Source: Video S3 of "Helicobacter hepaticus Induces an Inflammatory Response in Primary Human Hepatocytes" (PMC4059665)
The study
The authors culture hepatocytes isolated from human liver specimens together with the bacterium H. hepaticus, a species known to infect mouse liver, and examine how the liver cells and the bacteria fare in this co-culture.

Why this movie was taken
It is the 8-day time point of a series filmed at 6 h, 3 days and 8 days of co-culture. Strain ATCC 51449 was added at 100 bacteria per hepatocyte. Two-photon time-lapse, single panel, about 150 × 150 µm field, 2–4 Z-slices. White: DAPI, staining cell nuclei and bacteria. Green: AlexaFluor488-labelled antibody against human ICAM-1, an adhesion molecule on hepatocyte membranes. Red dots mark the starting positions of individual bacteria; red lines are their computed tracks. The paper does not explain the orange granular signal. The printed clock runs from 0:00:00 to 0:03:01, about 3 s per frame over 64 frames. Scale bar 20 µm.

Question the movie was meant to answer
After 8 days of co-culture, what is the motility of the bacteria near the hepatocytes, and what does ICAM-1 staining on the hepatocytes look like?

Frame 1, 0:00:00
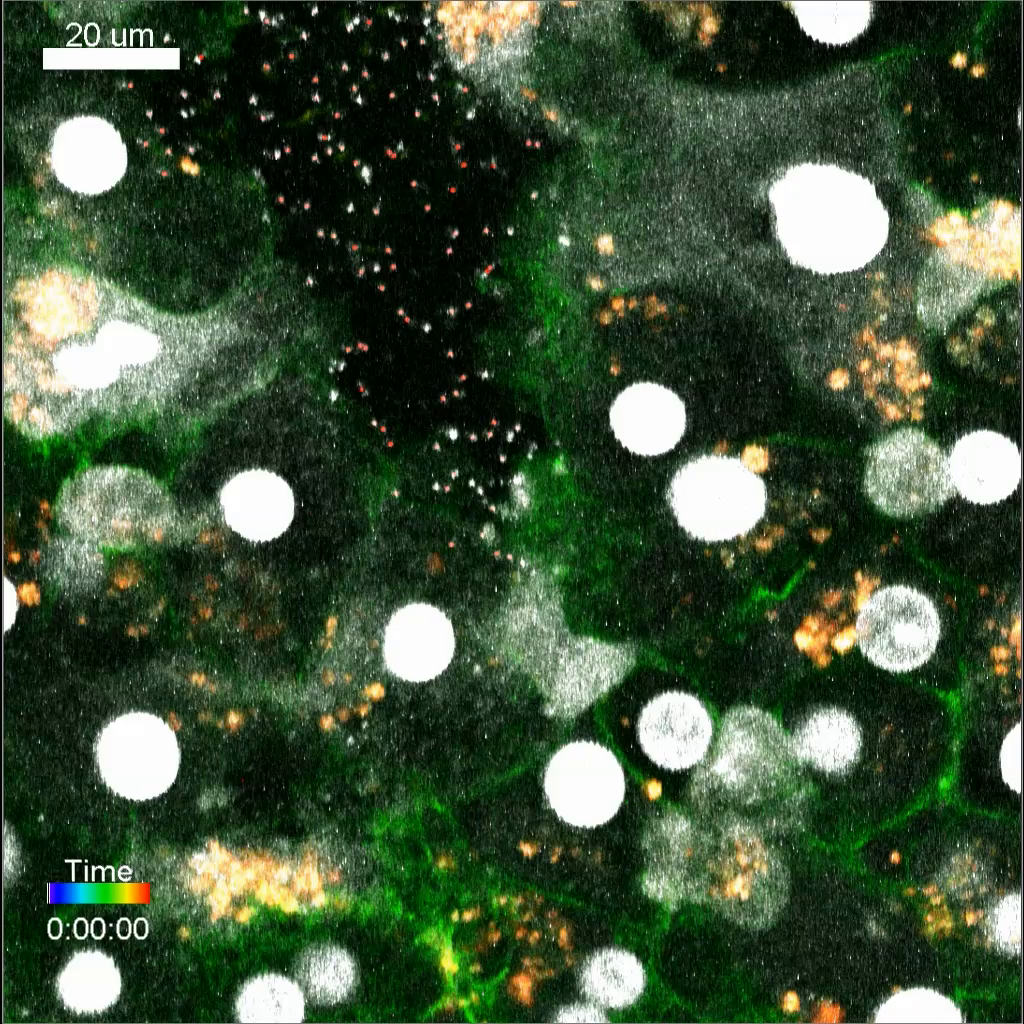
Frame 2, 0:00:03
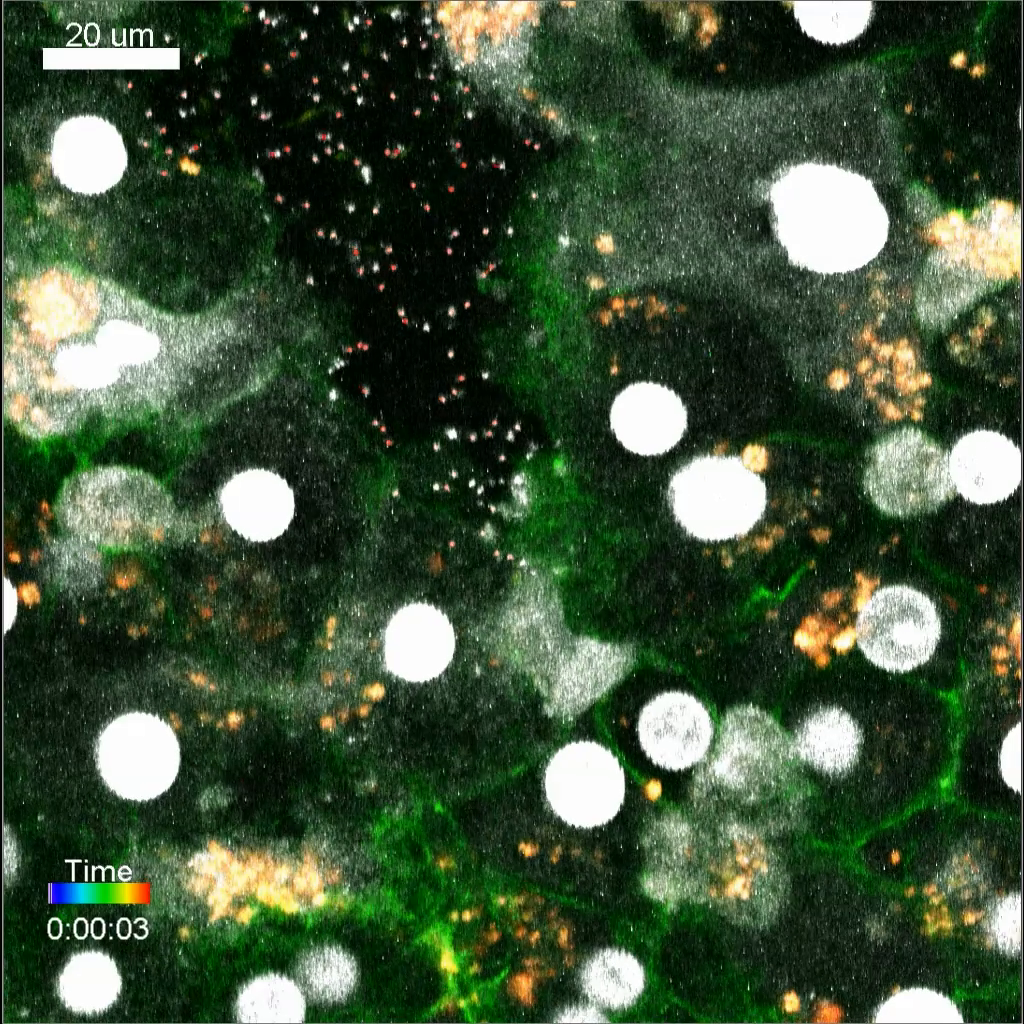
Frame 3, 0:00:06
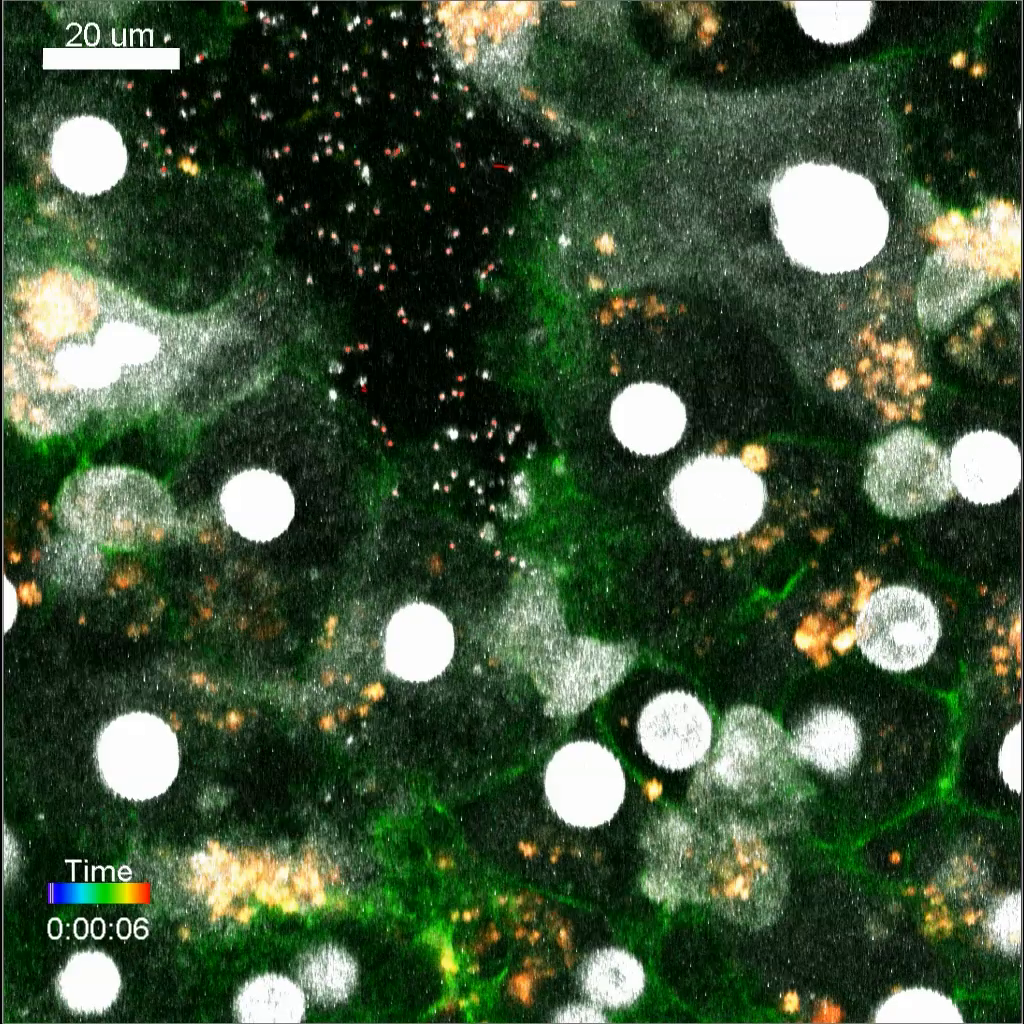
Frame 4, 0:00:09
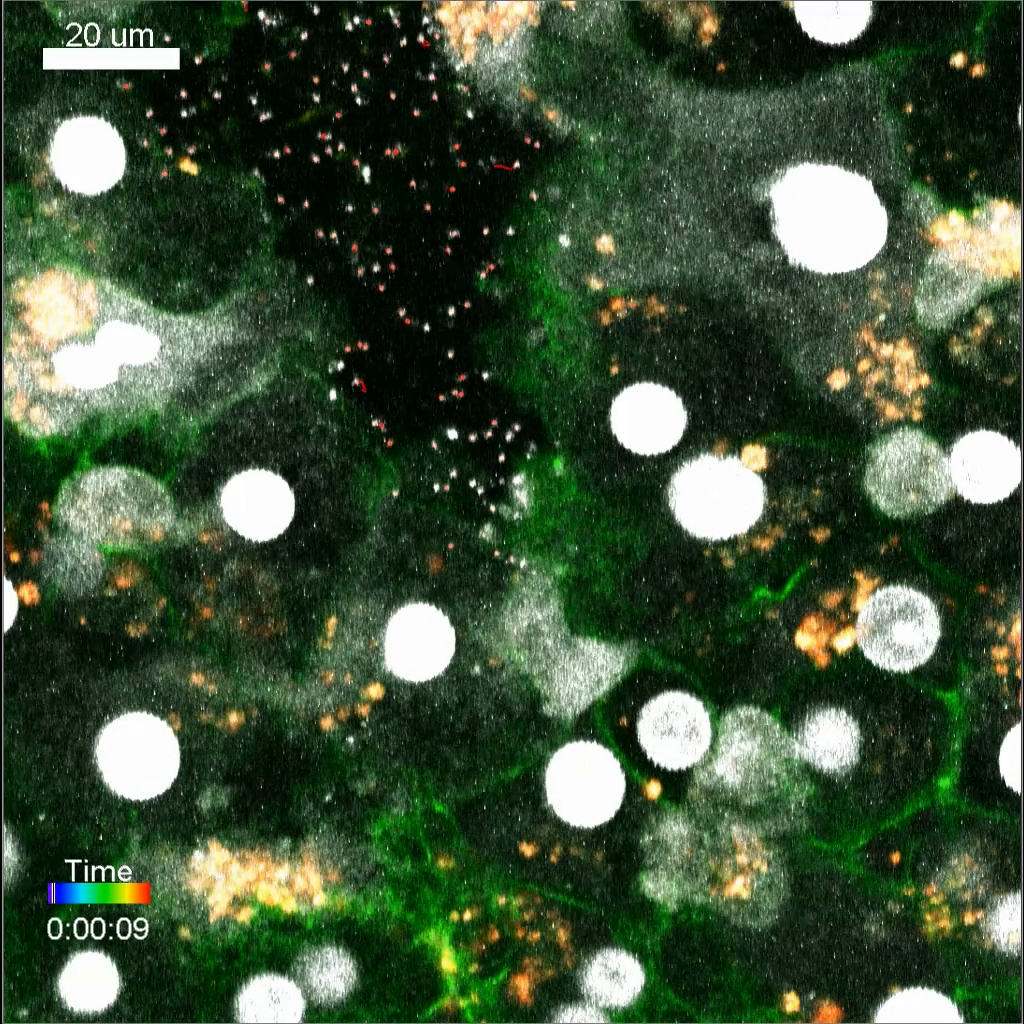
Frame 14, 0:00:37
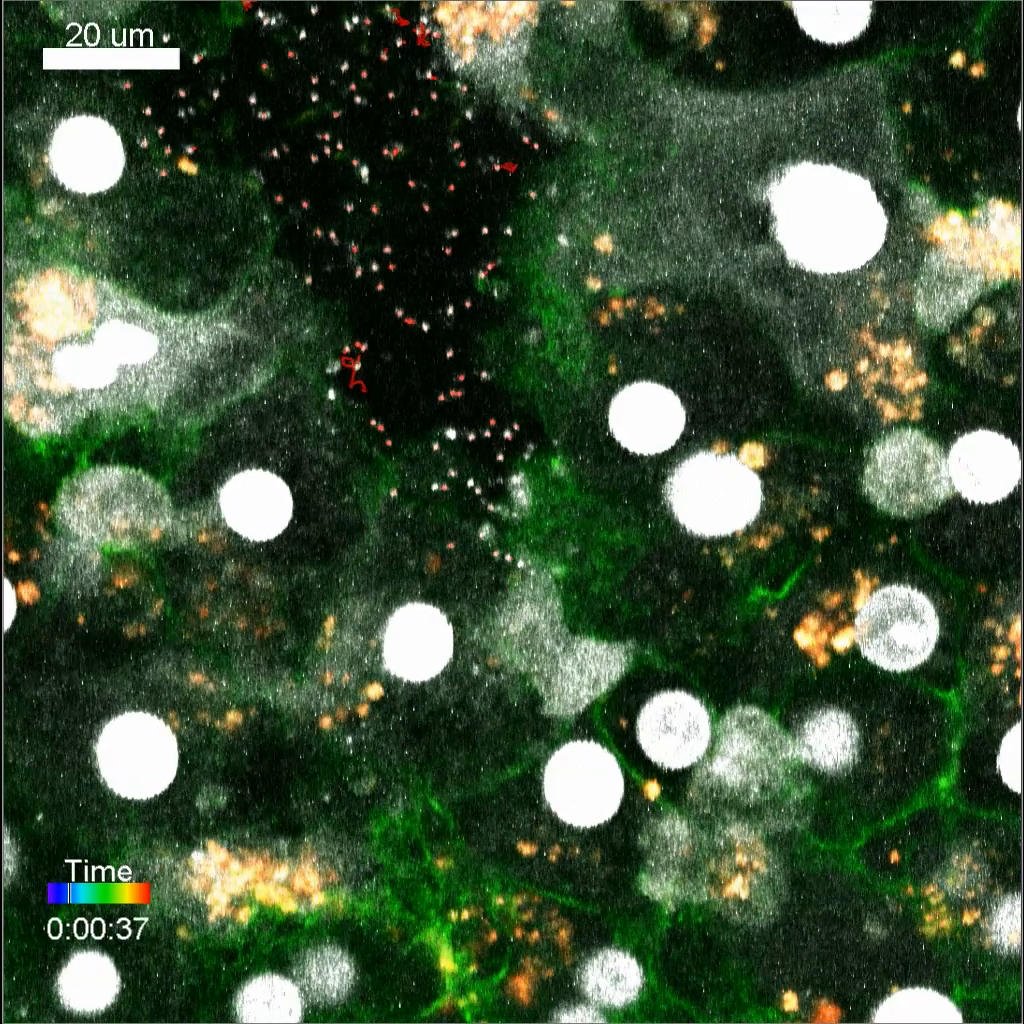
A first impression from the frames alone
An ICAM-1 border changes from a single kinked line to a double-walled, loop-like outline within three minutes. Seen: in the first frames ICAM-1 forms mainly one bright kinked line. From roughly frame 13 a second, fainter line becomes clearer on the far side, and later frames show a narrow dark space bounded by ICAM-1. Other borders in the close-up keep their form. Known: ICAM-1 is enriched on bile canalicular membranes in polarised hepatic cells, and canaliculi dilate and contract over minutes. Inference: this may be a surviving canaliculus, with its lumen opening or being brought into the optical section. Slow focus change is the strongest rival, because a nearby nucleus dims over the same period.

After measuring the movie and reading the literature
Liver-cell border seems to double as depth shifts
One stained border between liver cells seems to turn from a line into a loop over three minutes, but its second side is already there, about 3.4 µm away, in the first frames and most likely just brightens as the tissue and the imaged plane shift slowly in depth.

Hepatocytes seal narrow tubes between them, the bile canaliculi, and ICAM-1 gathers on these membranes. A border opening into a loop within three minutes could therefore be a canaliculus surviving eight days with H. hepaticus. The test that would decide, following each wall in the raw optical slices, cannot be run on this rendered movie. The claim concerns one border.

Something does change there. A faint second line beside the bright limb gains signal steadily; its fitted amplitude rises from 10.8 to 40.2. But one wall does not become two. In the first eight frames the second line is already a separate peak about 3.4 µm away, with a dark gap between. Spacing then rises from 3.40 to 3.66 µm. This is small but beyond the fit error, so it counts against a purely fixed outline; displacements put in by hand from 0.3 to 1.0 µm were recovered, so a larger opening would have shown.

Other objects change over the same minutes. Fifteen of 20 nuclei shrink steadily and five lose 18-58% of apparent area. The nucleus the first reader saw dimming shrinks unevenly, and some unsaturated nuclei brighten while others dim, which bleaching alone would not give. Far-side brightness follows the four nuclear areas tested (rho -0.90 to -0.93) and one of four granule groups. The bright wall fades as the far one rises.

Several measurements do not help this reading. With slow trends removed the wall and nuclei are not significantly linked, and three granule groups do not follow well. At a low threshold 17 of 20 nuclei keep at least 95% of their area, so any depth change is small, and one nucleus about 16 µm away moves sideways by 0.7 µm, so cells also deform. Counting sites of gain and loss did not discriminate between movies. In S2, the only other ICAM-1 movie, no second doubling border was seen.

Seen: a wall present from the start, brightening, with an 8% change in spacing. Inferred: that a slow depth change, whether stage drift or settling tissue, causes the brightening. Untested: whether the outline is a canaliculus at all. Human canaliculi are reported to cycle over 20-30 min, which gives a three-minute opening no special support. The paper's passages and Figs 1, 4 and 7 do not mention or plot the change; in the Fig 1C still the border reads as one line.

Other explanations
1) A real opening of a lumen, about 7%. For: spacing rises 0.26 µm beyond fit error; half-height lumen width rises 1.68 to 2.27 µm, though this grows when the far wall merely brightens against haze. Against: both walls and a dark gap are there from the start, and published canaliculus cycles take 20-30 min. 2) Sideways movement or reshaping of these cells, about 6%. For: the nucleus about 16 µm away at (713,492) moves 4.9 px (0.7 µm) while many others move 0-2 px, so there is local deformation. Against: it would move the walls more than brighten one of them. 3) ICAM-1 or antibody arriving at the far side, about 5%. For: mainly brightness changes. Against: nuclei change over the same time. Bleaching or display scaling as sole cause: excluded, since one wall rises as its neighbour falls. Canaliculus or ordinary cleft: cannot tell, no canalicular marker was used.

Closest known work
Nearest opened: PMC4867683 (passages read): canaliculi in HepaRG and human hepatocytes open and close spontaneously every 20-30 min, phase contrast each minute. Same: human hepatocyte lumens; differs: slower, no ICAM-1, no bacteria. PMC11006420 (passages read): most ICAM-1 sits on canalicular membrane in hepatic cells and controls canaliculus size; filmed at 4-15 min intervals with other labels. Same: ICAM-1 on canaliculi; differs: HepG2 and organoids. PMC8743267 (abstract opening only): ICAM-1 transport to apical membrane. What is left as new: nothing established; only an unproven 0.26 µm widening at one border.

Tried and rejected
First crops missed the border. Half-height lumen width (1.68 to 2.27 µm) rejected as depending on far-wall brightness; replaced by a fit. Detrended correlation gave nothing significant. Gain/loss counts in DAPI and red (S3 119/260 and 153/317, odd-even control 0) look like depth change, but S1, whose nuclei are steady, gives even more (250/437 and 587/544); moving bacteria and tracks were not masked there, so the counts are not used as evidence. Enlarging ten S3 gain/loss sites showed several to be sideways shift of bright lines or unclear.

